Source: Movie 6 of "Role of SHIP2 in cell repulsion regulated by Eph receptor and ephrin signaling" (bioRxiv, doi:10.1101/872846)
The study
The authors use HEK293 cell lines stably overexpressing either the receptor EphB2 or its ligand ephrinB1. They mix the two lines in culture, knock down the phosphoinositide phosphatase SHIP2 with siRNA in one or both, and test whether this changes how the cells respond to contact and how the two populations become arranged.

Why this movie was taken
It is a high-power view of a high-density mixed culture at a late stage of the segregation assay. Green: EphB2 cells treated with SHIP2 siRNA. Magenta: ephrinB1 cells without knockdown. Colours come from whole-cell CellTracker dyes (CMFDA green; CMRA red, recoloured magenta), so they show cell identity and shape, not protein location or signalling activity. Cells were plated on fibronectin. Single panel, no clock or scale bar in the frames shown. The methods give one image every 3 min for filming cell responses; that this interval applies here is not certain.

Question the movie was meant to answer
How do SHIP2-knockdown EphB2 cells and ephrinB1 cells behave when they touch, in shape, movement and position relative to each other?

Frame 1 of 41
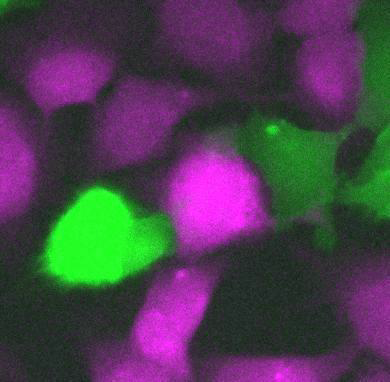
EphB2 cells touching ephrinB1 cells normally set off signalling in both directions. Ephrin binding clusters EphB2 and activates its kinase, and from other work this drives actin remodelling and contraction, so the cell collapses its edge and pulls away. In HEK293 cells without SHIP2 knockdown at low density, EphB2 cells stay on ephrinB1 cells for 25 min on average and collapse after 84% of collisions, and this repulsion drives sorting (PMC5550979). SHIP2 removes the 5-phosphate from PI(3,4,5)P3, making PI(3,4)P2, and so can influence protrusion and adhesion. Its SAM domain binds those of EphA1, EphA2 and EphA6 but not detectably those of other Ephs (PMC5993539), so a link to EphB2 probably runs another way. Here it is depleted only in the EphB2 cells, so the test is whether they still retract from ephrinB1 cells.

At the start, segregation looks incomplete locally. A compact EphB2 cell, with a dimmer lobe that could be a protrusion, a bleb or a second cell, already touches a rounded ephrinB1 cell, which a flatter EphB2 cell overlaps from the other side. That flatter cell is still joined to further EphB2 cells. The compact cell's intense CellTracker signal probably reflects dye load and thickness, not more receptor. Unlabelled gaps leave apparent room to move on fibronectin. One frame cannot show whether the compact shape is a repulsive response, low spreading or preparation for division.

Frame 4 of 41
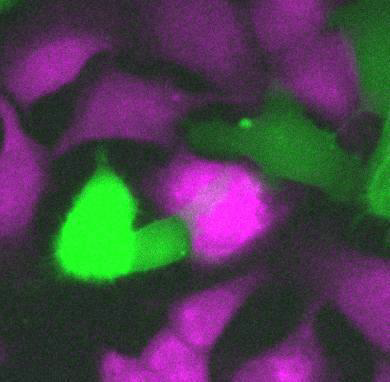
The SHIP2-depleted EphB2 cells reach out over ephrinB1 cells rather than collapsing away. The dimmer lobe lengthens slightly and sends a thin process across the rounded ephrinB1 cell, first as a narrow finger, then as a broader, tapering sheet that heads toward the flatter EphB2 cell. Its sharp edges, and the absence of EphB2-cell dye elsewhere in that ephrinB1 cell, make a lamella sliding over or under it far likelier than out-of-focus light. The lobe's persistence argues against a transient bleb but not a second cell.

Nearby ephrinB1 cells give way instead: the elongated one withdraws from the lobe and tapers to one side, and the one above develops a concave edge across a gap, into which the compact cell sends fine, filopodium-like processes that end as one spike. Reverse ephrinB1 signalling could drive this, but so could ordinary motility.

The flatter EphB2 cell draws in its lower edge, extends between ephrinB1 cells and spreads a small lamella onto the rounded one, while still joined to its EphB2 neighbours. Protrusion evidently continues after SHIP2 siRNA. Without a control here, none of this can be assigned to the knockdown.

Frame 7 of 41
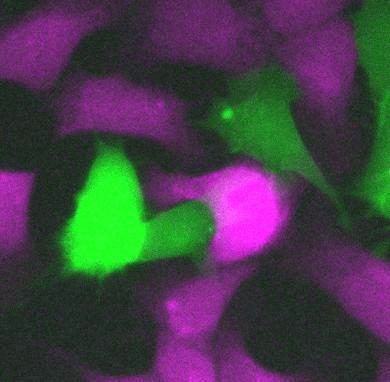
The SHIP2-depleted EphB2 lobe and the flatter EphB2 cell now meet across the ephrinB1 cell between them. The lobe's thin process forks, and by its upper branch it becomes continuous with the flatter cell's edge, while the flatter cell lays a small lamella over the same ephrinB1 cell. That cell draws its near side into a thin tail above the lobe and shifts its body away by roughly a quarter of its diameter, yet the lobe tip follows without a clear gap opening. EphB2 protrusion, ephrinB1 withdrawal, or both could drive this. The lobe also sends a small foot around the ephrinB1 cell's base toward the elongated one. The compact body shifts the same way, favouring a leading protrusion, though the sharp step in dye level still allows a second cell.

The flatter EphB2 cell repolarises: it withdraws its side arm, broadens between ephrinB1 cells, and narrows its opposite end into a tail, probably as actomyosin contracts the rear. Its body moves away from its EphB2 neighbours and the contact thins, so this step is intercalation rather than sorting. Contractility evidently persists, but the lobe stays on the ephrinB1 cell through it.

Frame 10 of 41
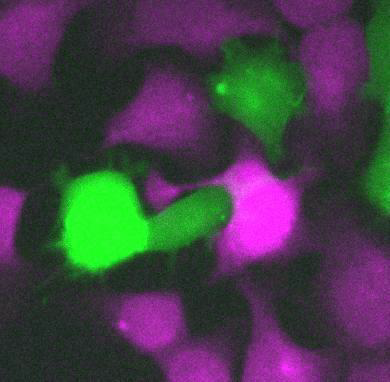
The SHIP2-depleted EphB2 cells pull in several processes, yet the lobe keeps its hold on the ephrinB1 cell. Its forked process briefly bridges that cell to reach the flatter EphB2 cell, then loses this homotypic link as the flatter cell's lower end lifts away; the sheet itself stays spread on the ephrinB1 cell. The compact cell withdraws its spike and rounds up, then grows fine processes again. The lobe loses its foot and a small gap opens at its lower tip, then nearly closes as it lengthens. The rounded ephrinB1 cell keeps shifting away, but its tail thins to a strand whose swollen end stays wedged beside the lobe, probably held by adhesion. The compact body barely moves as the lobe lengthens, so a separate second cell becomes more plausible.

The elongated ephrinB1 cell, after coming close to the foot, quickly drops its tapered end, rounds and retreats, as repulsion would predict, though ordinary tail release could look similar.

The flatter EphB2 cell snaps in its tail, losing its last contact with its EphB2 neighbours, then advances among ephrinB1 cells with a spiky edge. The upper ephrinB1 cell moves toward it, so not every heterotypic encounter is repulsive.

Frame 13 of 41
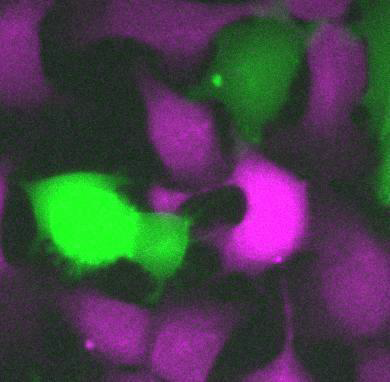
The SHIP2-depleted EphB2 lobe breaks its contact abruptly and retracts, a response consistent with Eph repulsion. It first spreads two prongs over the ephrinB1 cell; one frame later both are gone, with only fine strands left, and the lobe then shortens into a wedge as its dye signal brightens, probably because the cytoplasm thickens. If frames are 3 min apart, the contact lasted at least 30 min, not clearly longer than the 25 min average without knockdown (PMC5550979), so the timing alone does not show weakened repulsion. The ephrinB1 cell keeps a concave imprint of the lobe around an empty gap, so EphB2 withdrawal, probably driven by actomyosin, opened most of that space. The overlapping signal vanishes with the lobe, as expected of an EphB2 lamella. The ephrinB1 tail still spans the gap, its swollen end beside the lobe.

The lobe redirects a protrusion toward the lower ephrinB1 cells while the compact body spreads away, so the siRNA treatment has abolished neither retraction nor repolarisation. Their separate behaviour and persistent dye step still favour two cells.

The flatter EphB2 cell smooths its spiky edge and pushes up between ephrinB1 cells. The upper ephrinB1 cell elongates toward the imprinted one, perhaps beginning homotypic contact.

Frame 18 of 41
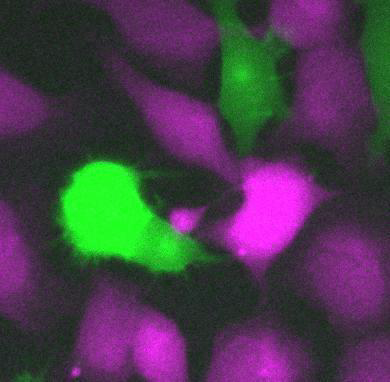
The dimmer SHIP2-depleted EphB2 lobe makes another brief heterotypic contact and lets go faster than before. It pushes its foot onto the two lower ephrinB1 cells, with slight signal overlap. A gap then opens as the ephrinB1 pair draws back, one of them rounding up, and the lobe narrows and swings its tip toward the imprinted ephrinB1 cell. Mutual Eph–ephrin repulsion fits this, but ordinary motility could too. The lobe's re-extension means retraction does not stop it exploring.

The ephrinB1 tail's swollen end rounds up on a thinning strand and again rests against the lobe; a faint ephrinB1 lamella then reaches back toward it, so it still appears linked to its parent cell. The lobe and compact body turn together with their dye step intact, as expected of two adherent EphB2 cells.

The flatter EphB2 cell narrows into a spindle, leaving fine fibres across a gap from its ephrinB1 neighbour, and extends away upward. Meanwhile the upper ephrinB1 cell elongates and meets the imprinted one, supporting the suggested homotypic contact.

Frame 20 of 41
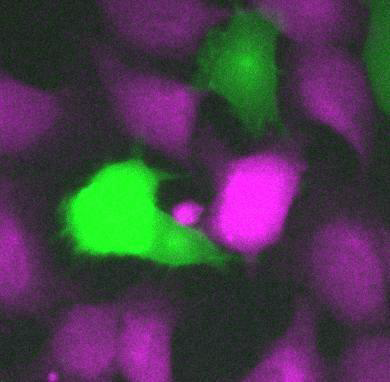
The SHIP2-depleted EphB2 lobe and the imprinted ephrinB1 cell now close on each other again, so their earlier separation was not lasting avoidance. The lobe extends its tip along the ephrinB1 cell's base, while that cell pulls in its far-side spike, fills out its concave imprint and shifts toward the lobe. Reduced repulsive signalling or simple re-spreading after retraction could allow this. The swollen ephrinB1 tail end rounds up against the lobe, but a short, beaded ephrinB1 link still joins it to its parent cell as the body closes in, so it has not pinched off.

The upper ephrinB1 cell quickly drops its tapered tip and becomes blunt. Its homotypic contact was therefore weaker than I suggested, though a faint lamella from the imprinted cell still reaches toward it.

The flatter EphB2 cell first retracts its lower tail, then spreads a broad lamella between the two upper ephrinB1 cells and re-extends a spiky lower edge. Rapid contraction and protrusion both persist, without clear sorting. The lower ephrinB1 pair keeps drawing back.

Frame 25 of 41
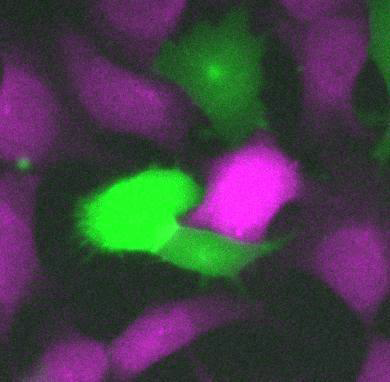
The SHIP2-depleted EphB2 cells now partly enclose the imprinted ephrinB1 cell instead of being repelled by it. The lobe slides along its base and extends a pointed process past it. The compact cell withdraws its thin spike, then advances a broad front until almost no gap remains. The ephrinB1 cell pushes a wedge into the notch between them, so this re-engagement is mutual; weakened repulsive signalling or adhesion outweighing it could explain this. The lobe's sharp border with the compact cell and its own bright centre make two adherent EphB2 cells the best reading.

The swollen ephrinB1 tail end quickly merges with that wedge as the cell body catches up with it, so the tail acted as a lasting foothold beside the lobe.

The flatter EphB2 cell draws back with a ruffle-like fold, briefly reaches toward the right-hand ephrinB1 neighbour, withdraws, then spreads left and down to the imprinted cell. Below, one of the ephrinB1 pair stops retreating and elongates beneath the lobe, keeping its homotypic contact but leaving a gap.

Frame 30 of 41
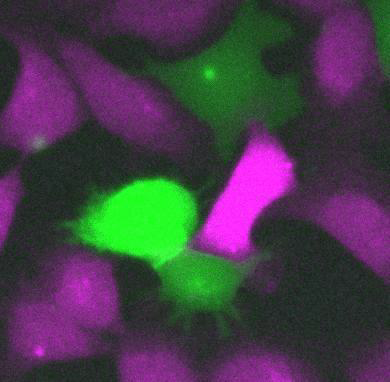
The SHIP2-depleted EphB2 cells respond differently at each contact. The lobe keeps its border with the imprinted ephrinB1 cell, while the compact cell smooths its front and a narrow gap reopens beside it, so the partial enclosure loosens. The ephrinB1 cell stretches into a column anchored at the lobe, with a concave free side, suggesting adhesion at its ends and contractile tension along its length. Faint ephrinB1 signal also appears past the lobe's shrinking process, perhaps a thin lamella or bleb.

The lobe swings down and fans out spiky protrusions. The lower ephrinB1 cell quickly drops its tail, climbs to the EphB2–EphB2 junction, then backs off the lobe and reaches the compact cell's underside without losing its homotypic partner. The left-hand ephrinB1 cell bulges toward the compact cell's spikes, then withdraws; filopodial contact could have triggered this.

The flatter EphB2 cell spreads several arms, one into space freed by its rounding right-hand ephrinB1 neighbour. Retreat thus remains local and often ephrinB1-sided, without clear sorting.

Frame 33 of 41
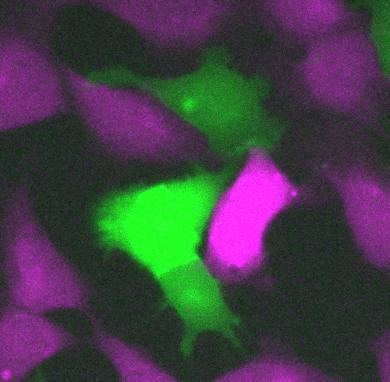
The SHIP2-depleted EphB2 cells trade one heterotypic contact for others and briefly gain a homotypic one. The lobe quickly peels off the imprinted ephrinB1 cell's base, withdraws its side process, narrows to a spindle, then re-extends as a two-pronged front into open substrate. Eph repulsion could drive this release, as could ordinary repolarisation. The ephrinB1 cell rising from below meets the lobe's spikes, then quickly tapers and withdraws. The compact cell meanwhile draws in its left-hand spikes and spreads a lamella along the ephrinB1 column until it touches the flatter EphB2 cell.

The ephrinB1 column stays elongated and concave without the lobe, so my suggestion that anchorage there sustained its shape is weakened; matrix adhesion may hold it.

The flatter EphB2 cell folds and withdraws its right-hand arms, then sends a thin arm over the spindle-shaped ephrinB1 cell while still touching the column's tip. The lower-left ephrinB1 cell retreats from the compact cell and partly separates from its partner, so homotypic contact is labile too. The compact cell and lobe keep their junction, so three EphB2 cells are now in contact, but whether this is stable sorting is not yet clear.

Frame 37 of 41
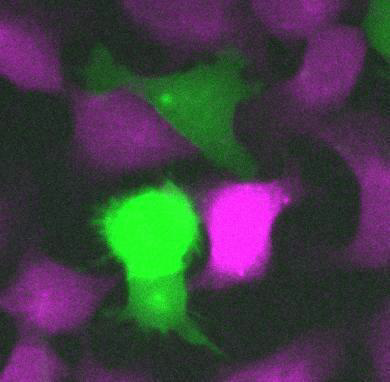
The SHIP2-depleted EphB2 cells still contract quickly, and not only at ephrinB1 contacts. The lobe abruptly drops both prongs and shortens into a thick stub, although no heterotypic contact is evident at its tips; ordinary protrusion–retraction cycling therefore explains this as well as repulsion. It then slowly grows spikes and a tapered process into open substrate.

The compact cell loses its upper lamella just as fast while the flatter EphB2 cell pulls back, so their new homotypic contact breaks within one frame. Weak homotypic repulsion, known for EphB2 cells (PMC5550979), or chance could do this. The compact cell bulges against the ephrinB1 column, then rounds up with fine, probably retraction-fibre spikes as a narrow gap reopens. Repulsion, reduced adhesion or early mitotic rounding could each contribute. Its junction with the lobe holds throughout. The lower-left ephrinB1 cell stretches toward the pair, meets a spike of the compact cell, then draws back.

The flatter EphB2 cell then extends an arm down to the column's top; the ephrinB1 cell blunts and broadens there. Its other arm fans out as the upper-left ephrinB1 cell draws away. EphB2 cells thus re-engage ephrinB1 cells rather than consolidating a domain.

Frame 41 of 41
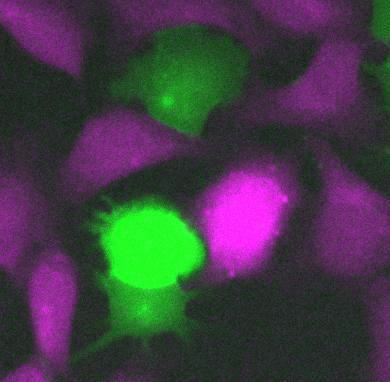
The SHIP2-depleted EphB2 cells end the movie still cycling between protrusion and collapse, without forming a shared domain. The flatter EphB2 cell touches the top of the ephrinB1 column, then abruptly withdraws that arm to a pointed remnant. It folds in its left arm and spreads a broad lamella up against other ephrinB1 cells. This release fits Eph repulsion, but a shift of the leading edge could also explain it. The freed ephrinB1 cell relaxes its concave side and becomes oval, filling some of the vacated space.

The compact cell sends up a brief spike, loses it, and presses a broad front back onto the ephrinB1 cell, slightly overlapping it, before a narrow gap returns. This renewed protrusion makes my mitotic-rounding suggestion less likely.

The lobe swaps its right-hand process for one reaching the tail of the lower-left ephrinB1 cell. That cell had narrowed beforehand, so this process did not trigger its retreat. The EphB2 pair stays joined while heterotypic contacts turn over; without a control, neither behaviour can be credited to SHIP2 loss.

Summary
Ephrin binding activates EphB2 and reverse ephrinB1 signalling. In HEK293 cells repeated heterotypic repulsion sorts mixed cells (PMC5550979). Times assume 3 min per frame, which is unconfirmed.

From 0 to 30 min (frames 1–11), the lobe, probably a second SHIP2-depleted EphB2 cell joined to the compact one, spread a forked process over a rounded ephrinB1 cell and met the flatter EphB2 cell across it (frames 4–9). The ephrinB1 cell shifted away, leaving a tail beside the lobe. The process collapsed within one frame (11–12), leaving an imprint. The lobe probed lower ephrinB1 cells and by 57 min (frame 20) had returned to the first. The EphB2 pair partly enclosed that cell at 72 min (frame 25). It became a column by 87 min (frame 30); the lobe peeled off by frame 31.

The flatter cell left its EphB2 neighbours by frame 8 and intercalated among ephrinB1 cells, moving about one and a half cell diameters by 120 min (frame 41). It touched the compact cell only briefly (33). The column was oval again by frame 41. No shared EphB2 domain formed.

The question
Partly answered. SHIP2-depleted EphB2 cells protruded onto ephrinB1 cells, sometimes for many frames (1–11), retracted (12, 31, 39) and often returned (20, 25, 38), so separation was not lasting. ephrinB1 cells also withdrew, rounded or elongated (7, 9, 18, 32) and sometimes advanced (25). The flatter cell gives the clearest positional result: it moved in between ephrinB1 cells.

Retraction therefore survives the siRNA treatment, though its cause is unproven: lobe prongs also collapsed without visible contact (34). In the control Movie 1, EphB2 and ephrinB1 cells parted and left a wide gap; in Movie 2, with EphB2-side knockdown, a spiky EphB2 cell stayed put as ephrinB1 cells moved off. That fits weaker EphB2 repulsion, but the first contact here is not clearly longer than the 25 min control average at low density (PMC5550979). A lone control EphB2 cell in Movie 4 also stayed among ephrinB1 cells, though compact, so being surrounded is not by itself a knockdown effect. With few cells and no signalling or knockdown readout, this movie cannot size the effect of SHIP2 loss.

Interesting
1. The ephrinB1 cell left a swollen tail beside the EphB2 lobe (frames 7–20), linked by a faint strand until its body caught up by frame 21. Eph–ephrin complexes may tether membranes until they are cleaved or internalised. The tail is clear; tethering is a guess, because an ephrinB1 cell in Movie 2 leaves a similar tail on open substrate. Test: membrane-tagged ephrinB1 at high resolution, with metalloprotease or endocytosis inhibitors.

2. One EphB2–EphB2 junction, between lobe and compact cell, held for all 41 frames, yet other homotypic contacts broke (flatter cell from its neighbours by frame 8, from the lobe's process by 10, from the compact cell by 34). N-cadherin is known to suppress EphB2 homotypic repulsion (PMC5550979), so the pair may have more of it, or may not have separated after division, although differing dye levels argue against recent sisters. Test: many contact lifetimes, with N-cadherin imaging or blockade and control siRNA.

3. A compact spot of EphB2-cell dye rides at the edge of a left-hand ephrinB1 cell from frame 21, moves with it, and overlaps its body by frames 30–31, where it looks pale. It could be material nibbled from an EphB2 cell, since EphB/ephrinB trogocytosis is known (PMC6781437), or adherent debris. It was already there on arrival, so uptake was not seen. Confidence is low. Test: confocal z-stacks with tagged EphB2 and endosome markers.

